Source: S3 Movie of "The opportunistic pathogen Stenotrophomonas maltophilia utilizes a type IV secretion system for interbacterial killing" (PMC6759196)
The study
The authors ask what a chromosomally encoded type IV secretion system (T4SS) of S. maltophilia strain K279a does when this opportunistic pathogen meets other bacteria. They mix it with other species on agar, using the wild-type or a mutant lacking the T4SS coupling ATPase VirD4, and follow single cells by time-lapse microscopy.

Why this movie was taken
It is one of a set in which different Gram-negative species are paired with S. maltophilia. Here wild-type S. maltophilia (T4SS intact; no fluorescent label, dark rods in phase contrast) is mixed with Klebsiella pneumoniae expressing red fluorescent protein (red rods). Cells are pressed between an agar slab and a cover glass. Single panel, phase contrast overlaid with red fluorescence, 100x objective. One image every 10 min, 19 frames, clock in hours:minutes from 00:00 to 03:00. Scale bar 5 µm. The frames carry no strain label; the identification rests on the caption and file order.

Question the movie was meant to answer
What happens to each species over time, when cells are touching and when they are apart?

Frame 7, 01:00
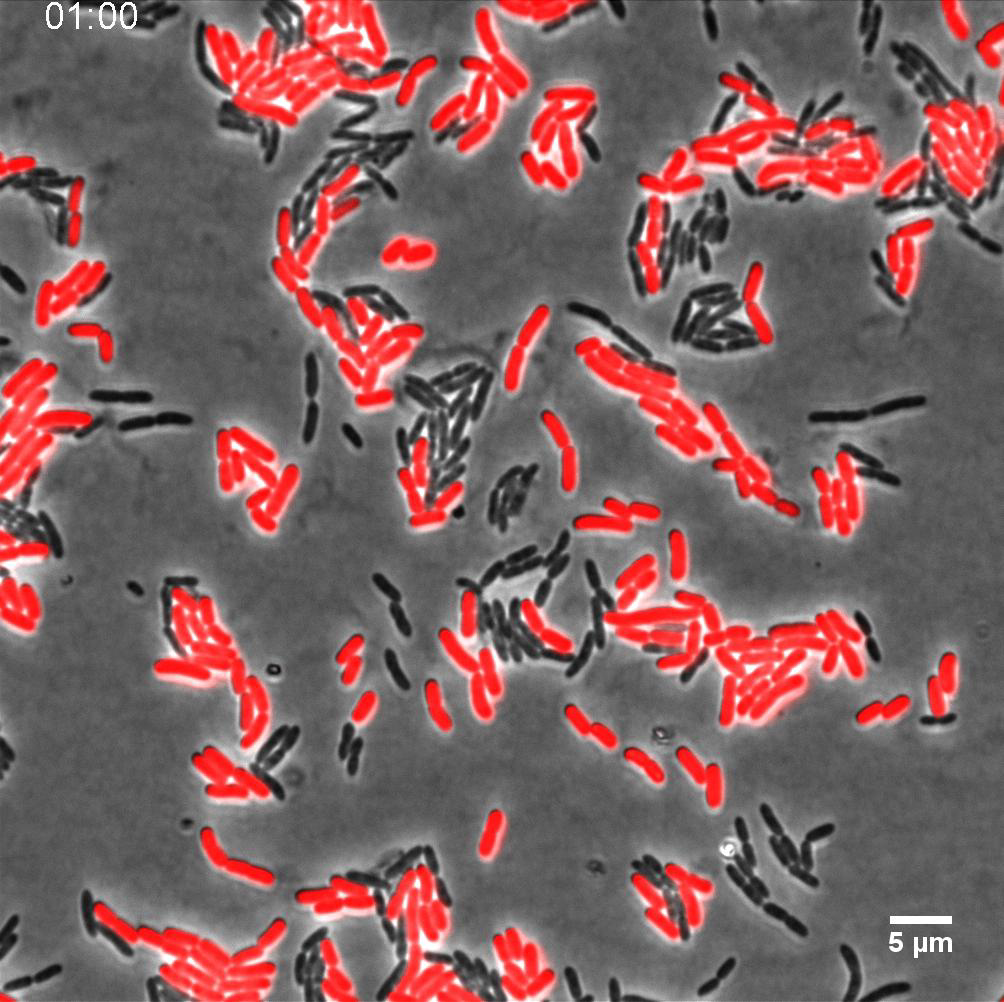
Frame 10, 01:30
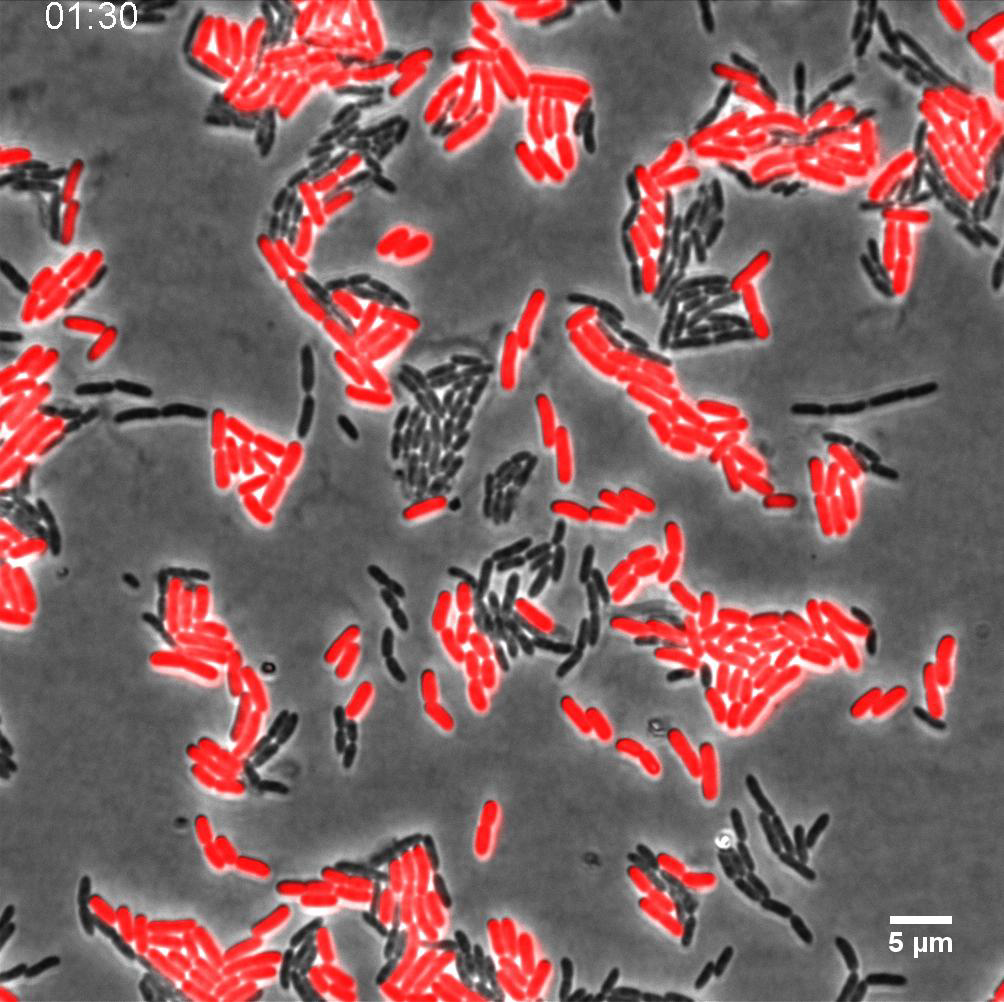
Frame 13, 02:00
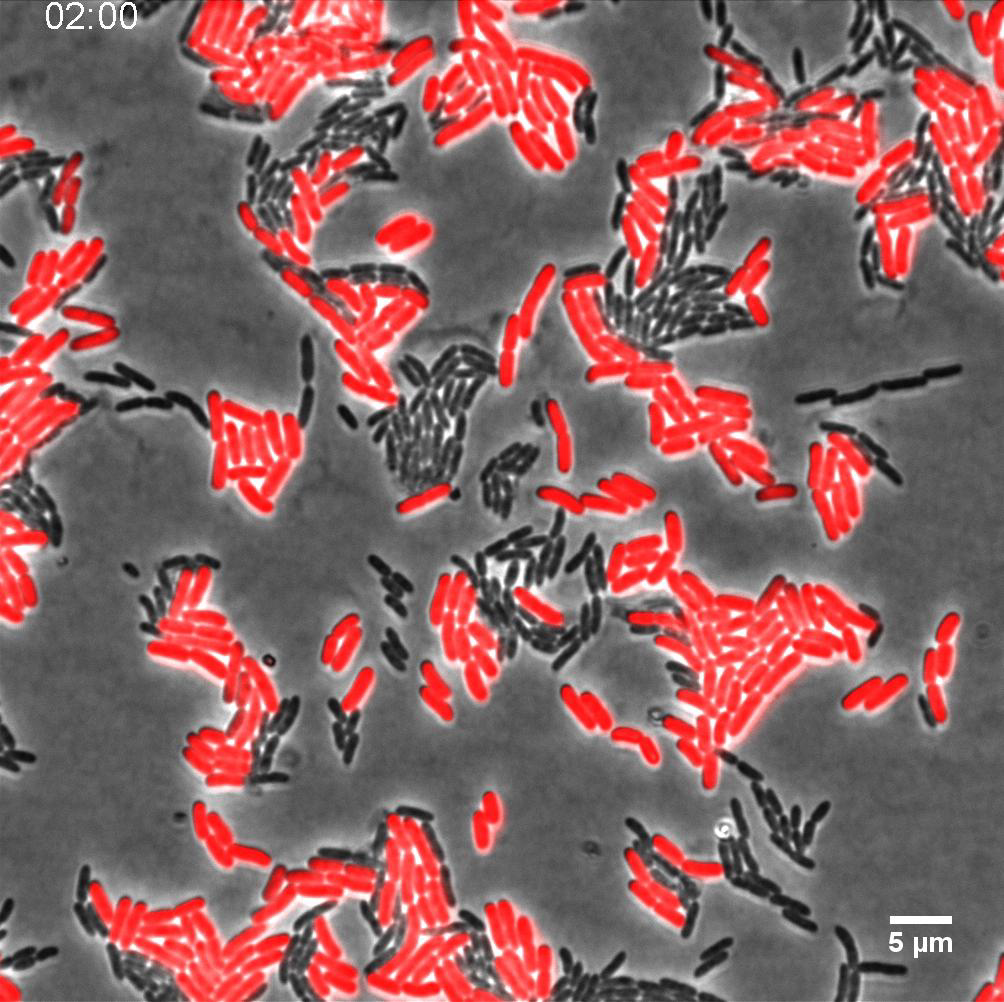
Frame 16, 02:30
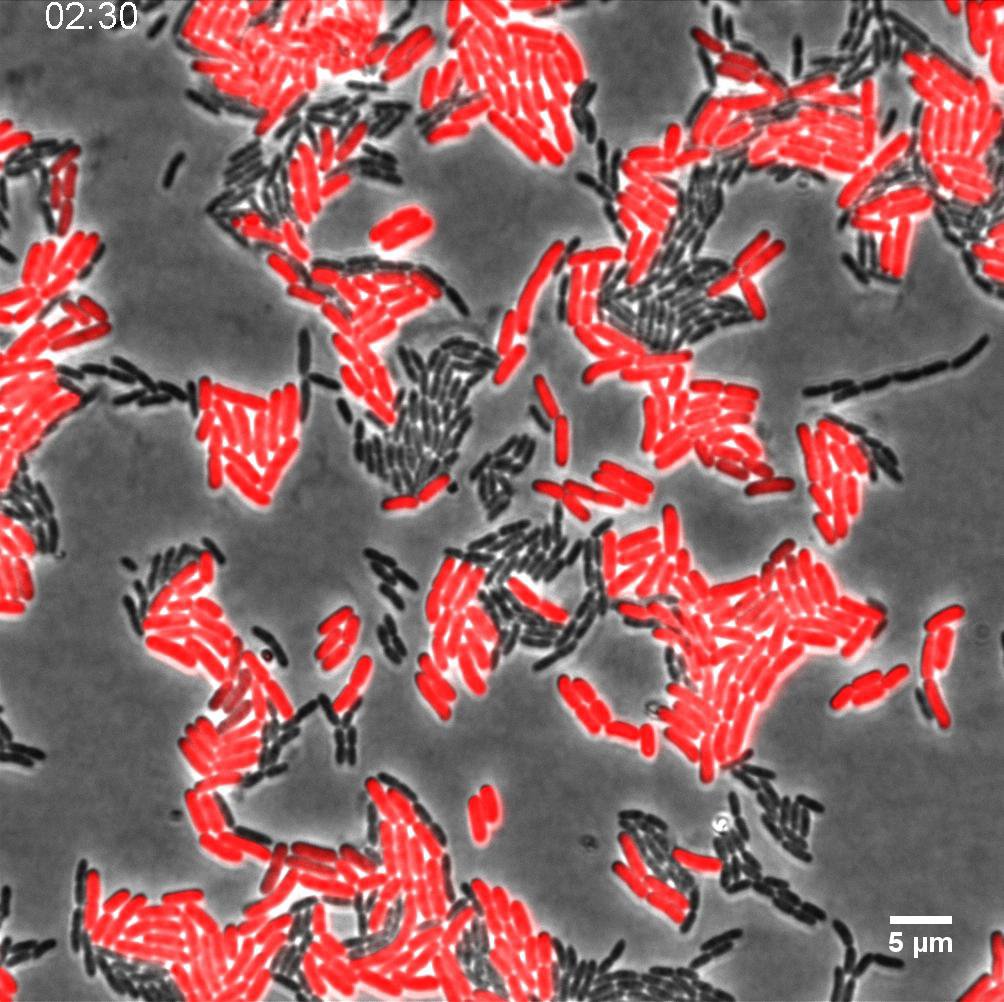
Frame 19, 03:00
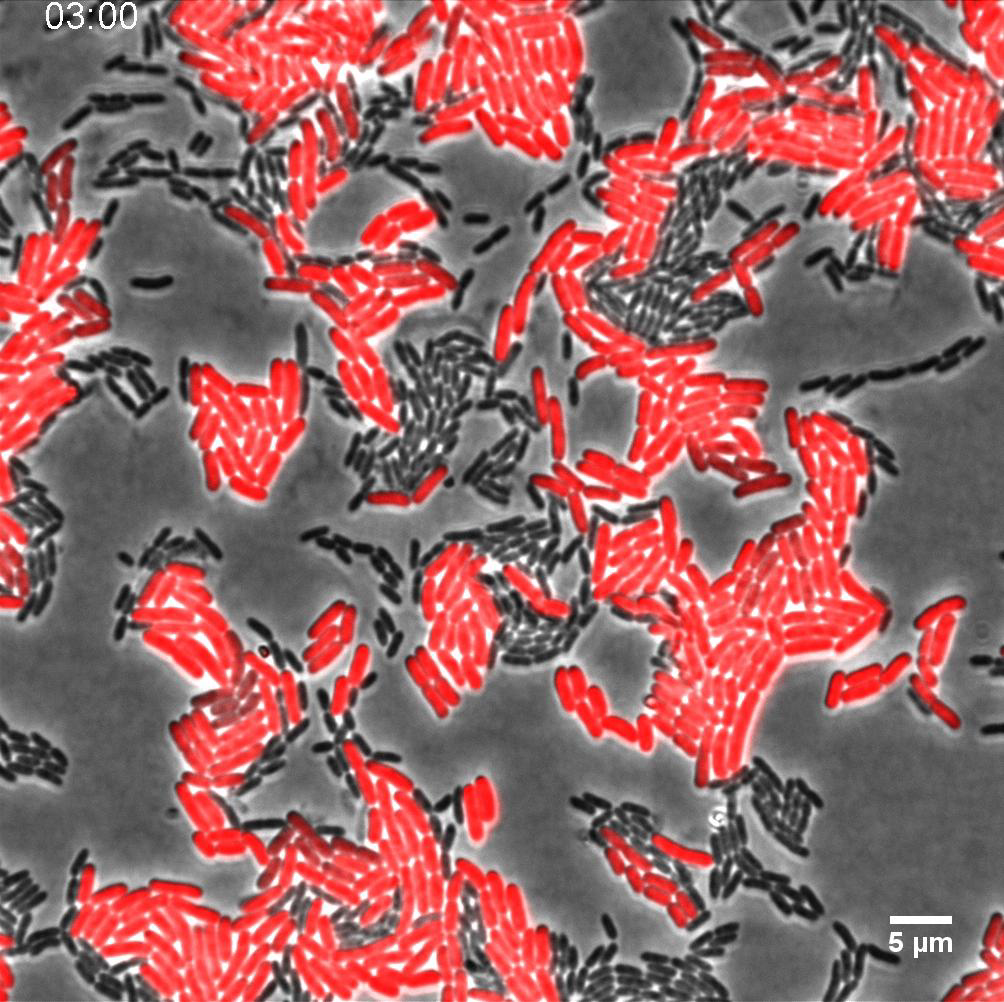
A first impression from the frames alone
S. maltophilia switches late, in several patches within about 40 min, from packed growth to single-rod dispersal. Seen: for about two hours S. maltophilia mostly expands as packed patches. A separate rod lies on open agar by 02:20, and from 02:40 to 03:00 single rods and short files appear in gaps beside several patches, including a fan that spreads about 8 µm in 10 min. Inference: growth pushing is too slow for this, so the rods probably move, perhaps by type IV pilus twitching. My earlier notes report no such spread in the VirD4-mutant movie with Klebsiella or in the wild-type movie with E. coli. A new possibility is that material from lysed Klebsiella, or local density, triggers exploration after a delay, so killing and searching for prey would be linked. A thickening liquid film under the agar is the main alternative.

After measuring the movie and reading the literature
Attacker bacteria leave packed patches after two hours
In one of six films checked, unlabelled S. maltophilia rods start appearing away from their packed patches after about two hours and twenty minutes, farther than growth alone would carry them, while labelled Klebsiella stays put; what moves them and what triggers it is untested.

The cause cannot be tested here: there is no pilus mutant, no S. maltophilia-only field among the movies opened, no density-matched virD4 field, and frames are 10 min apart. What can be checked is whether the rods leave.

They do, in 1 of 6 movies. For two hours S. maltophilia grows as packed patches among Klebsiella. Unlabelled area appearing more than 1 µm from any previous cell is at most 0.9 µm² through frame 13, then 1.5, 7.6, 5.2, 14.3, 19.5 and 25.6 µm² at frames 14-19. Of 86 flagged fragments in four late frames about 15 reach beyond 2 µm; 3 isolated rods lie 4.3-5.8 µm from any earlier cell. One fan advances about 8 µm in 10 min (by eye). Klebsiella scores at most 0.2 µm², so drift and bulk flow are not the source. Rods were not tracked, so their home patch is inferred; onset is gradual and uneven, and an isolated-rod count shows no clean switch.

Movement beyond growth pushing is thus supported. The motor is not: twitching, swimming and settling from a thickening film all fit. The first rod arrives in one step and then rests, and late files have bright rims, but the halo test has too few rods.

The lysed-prey trigger is not supported, and not excluded. Strong dispersal is absent from 5 of 5 other movies; 3 show weaker movement. Wild type with Typhi loosens late; wild type with P. aeruginosa shows one patch streaming at 01:40-02:00 and then nothing; wild type with E. coli stays packed. Late new area runs opposite to the paper's lysis percentages, but from three single fields, and the P. aeruginosa field had stopped expanding. In the virD4 mutant with Klebsiella two small groups realign late, so some rearrangement needs no killing; yet that field has about five times less S. maltophilia, and the other virD4 movie shows no late rise. Both facts leave room for a T4SS effect on extent. Departure sites are no nearer Klebsiella loss than other edges (crude).

The source text searched does not mention movement, its Fig 2A plots lysis only, and scoring ended at 100 min. The nearest opened paper reports bulk-plate twitching of S. maltophilia isolates, with K279a only in silico. What is left as new is single-rod spread in one field. My best reading, at about even odds, is ordinary surface motility starting late in this preparation.

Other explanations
(1) Thickening liquid film, allowing flagellar swimming, rafting or deposition of floating cells (about 0.3). For: the first stray rod appears in one step and then rests about 20 min; bright rims around late files in S3 and S15. Halo at 0.4-0.6 µm from isolated rods is 6-10 grey levels early and 12-22 at frames 15-19, but only 1-5 rods per frame. Against purely passive flow: Klebsiella stays. (2) Killing or Klebsiella lysate as trigger (about 0.12). For: strongest in wild type with Klebsiella; both virD4 movies lack strong dispersal (S15: 0.4 µm² beyond 2 µm over frames 15-19, against about 5.6 expected at S3's rate per area). Against: S15 has about five times less measured S. maltophilia, so is underpowered; new area (>1 µm, frames 15-19) is 72.2 for Klebsiella, 27.4 for Typhi and 2.8 µm² for P. aeruginosa, opposite to reported lysis of 65, 73 and 84%. That ordering is weak: three single fields, and S5 unlabelled area is flat from frame 13 (336 to about 327 µm²), so its cells may have stopped growing. S1 is a small field with focus changes. Departure points lie no nearer earlier red-loss sites than other edges (6.7 versus 3.8 µm median, 43 fragments), with a crude unvalidated mask. (3) Density alone: unlikely, see S4. (4) Growth pushing or division (about 0.05): may explain most S4 and some S15 change, not the isolated rods. (5) Drift, focus, splice (about 0.02): background and Klebsiella stay registered.

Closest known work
Nearest opened: PMC6984648 (passages), S. maltophilia clinical isolates twitching in subsurface agar plates over 96 h; K279a only in silico, ATCC13637 zero. Same: species, surface spread under agar. Left as new: single-rod spread of K279a in one field starting after about 2.3 h beside prey, with the motor unproven. PMC8389850 (passages; abstract): X. citri twitching, imaged on slabs built as here after 4-6 h growth; different species, no prey. Abstract only: PMC5385500, P. aeruginosa pilus activity rises with surface sensing; PMC11423576, surface hydrophilicity promotes twitching; PMC4348357, P. aeruginosa answers kin lysis with antibacterial factors; PMC8460266, Myxococcus couples motility with contact killing; PMC10281587, P. aeruginosa T6SS killing depends on type IV pili.

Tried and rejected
Isolated dark-rod count per frame: 19 at frame 1, 12-26 between, 30 at frame 19; no clean switch, so it does not support one. Halo profile as wet-film test: too few rods. Lysis-proximity test: came out against the lysate idea, but the loss mask also catches pushed Klebsiella and has no validated positive. S16 frame 2 (33.8 µm²) and its small steady baseline treated as registration or threshold artefact. S1 spikes of about 3 µm² at frames 18 and 21 follow defocused frames 17 and 20. S5 frames 11-13 (4.3, 6.8, 5.2 µm²) are coherent patch streaming, not single rods. S2, S17 and X. citri movies not opened (five-movie limit).

